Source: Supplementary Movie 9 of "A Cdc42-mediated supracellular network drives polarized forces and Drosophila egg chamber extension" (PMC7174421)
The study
The authors examine the actin and myosin network on the basal side of the follicle cells, the single-layered epithelium around the Drosophila egg chamber, while the chamber changes shape. They use live imaging, genetics, light-controlled proteins and laser cuts to ask how forces in this network are organised and what the small GTPase Cdc42 does in it.

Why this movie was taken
It is one of a set of laser cuts in single cells, made along different axes and in different genotypes. This is a control cell, expressing the membrane marker mCD8GFP (green) without any Cdc42 transgene, at about stage 9. Myosin II is labelled with MyoII-mCherry (red). The view is of the basal side. An infrared femtosecond laser cuts the medial basal network along a line parallel to the dorsal-ventral axis; the cut line and the axes are not marked in the frames. Single panel; the printed clock runs from 00:00 to 01:01 (min:s) over 62 frames, about 1 s apart. Scale bar 5 µm.

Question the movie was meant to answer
How does the basal myosin network, and the cell around it, respond to a cut along this axis?

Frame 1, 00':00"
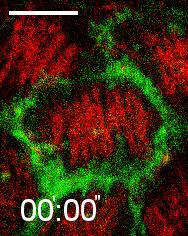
The cell at the centre is a follicle cell seen from its basal side, the face that sits on the basement membrane around the egg chamber. Here actin filaments and Myosin II form parallel, stress-fibre-like bundles that end at adhesions to the matrix. Other work shows that these bundles lie mostly across the anterior-posterior axis and that their myosin rises and falls over minutes; their pull helps restrain the chamber's girth as it elongates.

The network now looks intact and loaded with myosin. MyoII-mCherry forms several roughly parallel streaks across the medial basal area, with no clear gap that would mark a cut. Neighbouring cells carry streaks too, with a slightly different tilt in one of them. mCD8GFP outlines a polygonal cell about 10 µm wide, and a myosin-poor margin separates much of the network from this outline.

If the streaks follow the usual dorsal-ventral orientation, the cut will run along the bundles rather than across them. It would then mainly test the sideways links between bundles, and perhaps sever few bundles end to end. Prompt opening at right angles to the cut would point to tension across the bundles; little opening would suggest that force is carried mainly along them. Tension cannot be read from myosin level alone in this still frame.

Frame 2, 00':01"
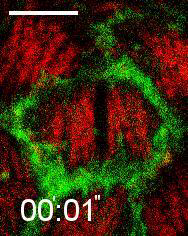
The laser has now split the medial basal network. A myosin-free slot about 1 µm wide and 5 µm long runs the full height of the MyoII-mCherry area, parallel to the streaks. Because the cut follows the dorsal-ventral axis, this confirms that the bundles lie close to that axis: the cut has removed the one or two bundles in its path and the links between their neighbours, leaving most bundles uncut along their length.

The basal membrane in the cut has also lost most of its faint mCD8GFP signal, while the mCD8GFP outline of the cell is unbroken and unchanged in shape. The laser has therefore at least bleached the membrane over the bundles, or damaged it locally; whether the signal returns will help tell which.

The streaks beside the slot have moved by no more than about 0.1 µm on either side, so the straight, even slot is mostly the zone destroyed or bleached by the laser rather than recoil. In the companion movie of a cut along the other axis, across the bundles, the gap is already more than 2 µm wide in the first frame after the cut. Whether the edges here now separate will show how much tension was carried across the bundles.

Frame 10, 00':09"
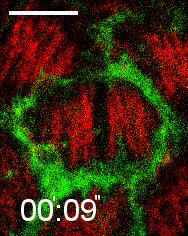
The cell's basal membrane recovers across the cut while its myosin network does not. The faint mCD8GFP signal that the laser removed from the slot has climbed back over these 8 s to most of its earlier level. This speed fits marker spreading in from neighbouring membrane that is continuous, or was quickly resealed, so the cell probably has no lasting basal wound. MyoII-mCherry stays absent from the same strip.

The two halves of the network ease apart by only about 0.1 µm, taking the slot from 1.0 to 1.1 µm. The movement is small but steady. In the companion cut across the bundles the gap doubles over the same period, to more than 4 µm. The weak opening here suggests that little tension was stored across the bundles and that their pull is directed mainly along their length, where the uncut bundles still reach their end anchorages. Adhesion to the basement membrane could hold back some sideways pull, so weak opening does not prove that lateral links are absent.

The flanking bundles remain straight and parallel, and the mCD8GFP outline keeps its shape.

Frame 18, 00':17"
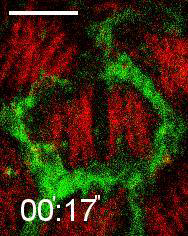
The cut network is still relaxing, but very little: 16 s after the cut the myosin-free slot is about 1.15 µm wide, some 0.05 µm more than at 9 s. The opening is slowing down, as expected when a small stored tension relaxes against drag. Most of the displacement comes from one edge, on the side of the membrane-rich corner, so the two halves are not equally loaded or equally held. Sideways tension is therefore weak rather than absent, though matrix adhesion could still be limiting the movement.

The mCD8GFP signal over the slot has levelled off near its value before the cut and does not gather there, and the outline of the cell is unchanged. This fits damage confined mainly to the cortical network rather than a large or lasting membrane wound.

MyoII-mCherry has not re-entered the slot, and the flanking bundles remain straight, so they have probably kept their end anchorages. In FRAP of these cells, basal myosin recovers with a half-time of about 60 ± 30 s [PMC5865161], so at 16 s the lack of refilling cannot yet tell filament loss from bleaching.

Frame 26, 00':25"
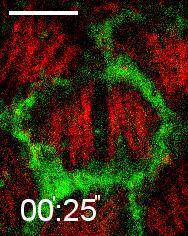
The basal network is close to a new mechanical balance 24 s after the cut. The myosin-free slot is about 1.2 µm wide, only a few hundredths of a micrometre more than at 17 s. The small opening has thus slowed almost to a stop, the course of a damped relaxation that had little tension to release. Attachment to the basement membrane may have limited it.

The bundles beside the slot keep their length and straightness, and their ends have not pulled back, so they have probably stayed anchored and can still bear load along the dorsal-ventral axis. MyoII-mCherry has not filled the slot. One streak beside it, on the side whose edge has moved more, is slightly brighter than before relative to the rest of the cell, while the other edge is not; this may be myosin crowding together as that edge shifts.

A faint mCD8GFP speck persists within the slot without growing or spreading, and it lies close to a spot already present before the cut. It is therefore unlikely to be membrane repair, and its origin is unclear.

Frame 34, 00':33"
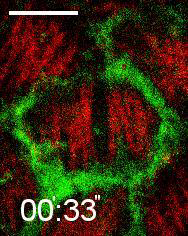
The cut network has settled 32 s after the cut, with no closure or contraction over this interval. The myosin-free slot remains about 1.2 µm wide, and its edges stay straight along the dorsal-ventral axis, so any tension across the bundles that is left is either small or held by matrix adhesion.

MyoII-mCherry has dimmed by about a tenth since the cut, but the neighbouring cells have dimmed as much. This is bleaching by imaging, and not evidence that the cut cell is losing contractility. The streaks themselves are as distinct as before. The mCD8GFP outline also holds, so the cell shows no clear shape change.

The continued absence of myosin in the slot makes physical loss of bundles more likely than bleaching alone. With the half-time reported for basal myosin in these cells, about 60 ± 30 s [PMC5865161], a bleached but surviving bundle should by now have regained part of its signal. Slow exchange could still explain it.

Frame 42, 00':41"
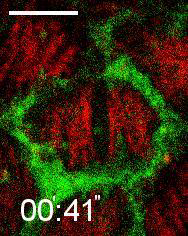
The cut network keeps its mechanical balance 40 s after the cut, with no sustained movement over this interval. The myosin-free slot is still about 1.2 µm wide and the flanking bundles stay straight and full-length. Any lateral pull is therefore still small or held by adhesion to the basement membrane, and the cell has not contracted to close the gap.

MyoII-mCherry keeps fading at the same slow rate in the cut cell and its neighbours, and its streaks stay equally distinct, so the cut has not set off disassembly of the surviving bundles. The thin mCD8GFP projection near one corner also persists without a trend in length or brightness. It was there before the cut, and its distance from the slot gives no reason to tie it to the wound; it may be a basal fold or protrusion.

The slot remains free of myosin, so neither new bundle assembly nor sideways spread of neighbouring bundles has begun visibly.

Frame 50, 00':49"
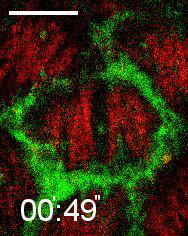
The cut network has not visibly changed by 48 s after the cut. The myosin-free slot is still about 1.2 µm wide, and the bundles beside it remain straight, with their ends in place. This cut cannot measure the pull along the bundles. The companion movie of a cut across them can: there the severed ends draw back until the gap is about 6 µm wide by this time. Since that network slides so far, matrix adhesion evidently does not lock it in place, which makes low tension across the bundles the better reading here.

The cell shows no sign of compensating for the lost bundles by recruiting more myosin overall: MyoII-mCherry in both halves fades in step with the neighbouring cells. Only the streak along one edge of the slot has kept its brightness better, while the bundles just behind it have lost a little more, which suggests crowding or redistribution within that half. In other work, basal myosin rises and falls with a period of about 6–8 min [PMC4759631], so a slow response could still lie ahead.

The mCD8GFP outline and the small speck in the slot both persist without spreading, so further membrane change and cell-shape change remain undetectable.

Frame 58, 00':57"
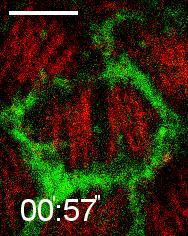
The cut network stays in its new balance 56 s after the cut, with no clear change over this interval. The myosin-free slot is about 1.2 µm wide, and the bundles on both sides remain straight and reach as far toward the cell edges as before. In other cells, severed stress fibres usually retract over seconds to tens of seconds, so most of any sideways recoil should already have appeared. The nearly static slot fits a network that pulls mainly along the dorsal-ventral axis, although basement-membrane adhesion could still hide some lateral tension.

The MyoII-mCherry streaks are dimmer but as distinct as before, in the cut cell and its neighbours alike, so there is no sign of bundle remodelling beyond the relatively brighter streak at one edge of the slot. Myosin still has not re-entered the slot, and the mCD8GFP outline keeps its shape, so the cell has neither rebuilt the lost strip nor visibly deformed within about a minute.

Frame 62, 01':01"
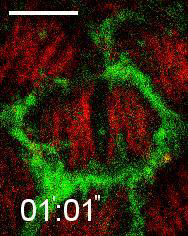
The cut cell ends the movie in the same mechanical balance, with no visible change over these last 4 s. One minute after the cut, the myosin-free slot is still about 1.2 µm wide, the flanking bundles remain straight and full-length, and the mCD8GFP outline holds.

Taken together, most of the opening was made by the laser in the first frame after the cut, and about 0.2 µm followed, mainly in the first 20 s and mostly at one edge. The basal network therefore behaves as parallel bundles that can lose a strip without their neighbours springing apart or the cell changing shape. The companion cut across the bundles, in another control cell, opens to about 6.5 µm in the same minute, so most tension runs along the dorsal-ventral axis. A review of this system likewise puts the tension along this axis an order of magnitude above that along the anterior-posterior axis at stage 9 [PMC7961075].

The membrane marker returned to the slot within about 10 s, but MyoII-mCherry has not returned at all. With a half-time of about a minute for basal myosin exchange [PMC5865161], bundles that were only bleached should have regained much of their signal, so the strip has probably lost its filaments, and rebuilding them takes longer than a minute.

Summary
Follicle cells carry parallel, stress-fibre-like actomyosin bundles on their basal side, anchored to the basement membrane. Other work shows that their pull helps restrain the egg chamber's girth. At 00:00 MyoII-mCherry marks an intact set of bundles across the medial basal area. By 00:01 the laser has removed a strip about 1 µm wide and 5 µm long, parallel to the bundles, so they lie close to the dorsal-ventral axis. The cut takes out a bundle or two and the links beside them, leaves the others whole, and also darkens the mCD8GFP-marked membrane within the strip.

The membrane signal returns to most of its earlier level within about 10 s, so the membrane is probably continuous or quickly resealed. The two halves of the network barely separate: the slot widens by about 0.2 µm, mainly by 00:20 and mostly at one edge, and then stays near 1.2 µm to 01:01. The flanking bundles stay straight and full-length, probably still anchored and bearing load. Myosin does not refill the slot, and its overall level in the cut cell fades only as fast as bleaching in the neighbours. One streak beside the slot becomes relatively brighter. The mCD8GFP outline keeps its shape. The cell has thus lost part of its network without visible collapse, recruitment of extra myosin or repair of the bundles within a minute.

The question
The movie answers the question for this axis. After a dorsal-ventral cut, the basal myosin network stays open with only slight, decelerating recoil, and the cell around it does not visibly deform. Comparing 00:00 with 00:01 shows the loss of the strip, with neighbouring streaks shifted by no more than about 0.1 µm; 00:09, 00:33, 00:49 and 01:01 show the near-static edges and stable outline. In the companion movie of a control cell cut across the bundles, the gap is over 2 µm at 00:01 and about 6.5 µm at 01:01. Tension is therefore much higher along the bundles than across them, in line with the roughly tenfold difference between the axes reported for stage 9 [PMC7961075]. The limits are that each axis is seen here in one cell, that matrix adhesion may hold back some sideways movement, and that this movie says nothing about Cdc42.

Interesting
First, MyoII-mCherry does not return for a minute, although mCD8GFP does within about 10 s. Basal myosin in these cells exchanges with a half-time near 60 ± 30 s [PMC5865161], so bleaching alone should have been partly reversed, and loss of filaments is more likely. Confidence is high for the absence, moderate for the cause. Low-power bleaching of an equal strip, plus actin and adhesion markers in cut cells followed for 10 minutes, would test it.

Second, the streak along one edge of the slot brightens by about a fifth relative to neighbouring cells over the minute, mostly toward one end, while the bundles just behind it lose a little more than bleaching. The total in that half keeps pace with the neighbours. The edge that brightens is also the one that moves most, so bundles there may be crowding together; local transfer of myosin is an alternative. Confidence is moderate for the change, low for the cause. Repeating the cut in more cells with an actin marker would show whether filaments or only myosin concentrate.

Third, a faint mCD8GFP spot lies near the cut site at 00:00 and can be followed at nearly the same place to 01:01. It is probably one structure that predates the cut and is not a repair product; it might be a vesicle or membrane invagination. A thin projection at the membrane-rich corner also predates the cut and persists. Stage 9–10 follicle cells send filopodia into their neighbours' actomyosin cortex [PMC7961075], so it could be one of these, or a fold. Confidence is low for both identities. Endosome markers, and mosaic membrane labelling with z-stacks, would help.

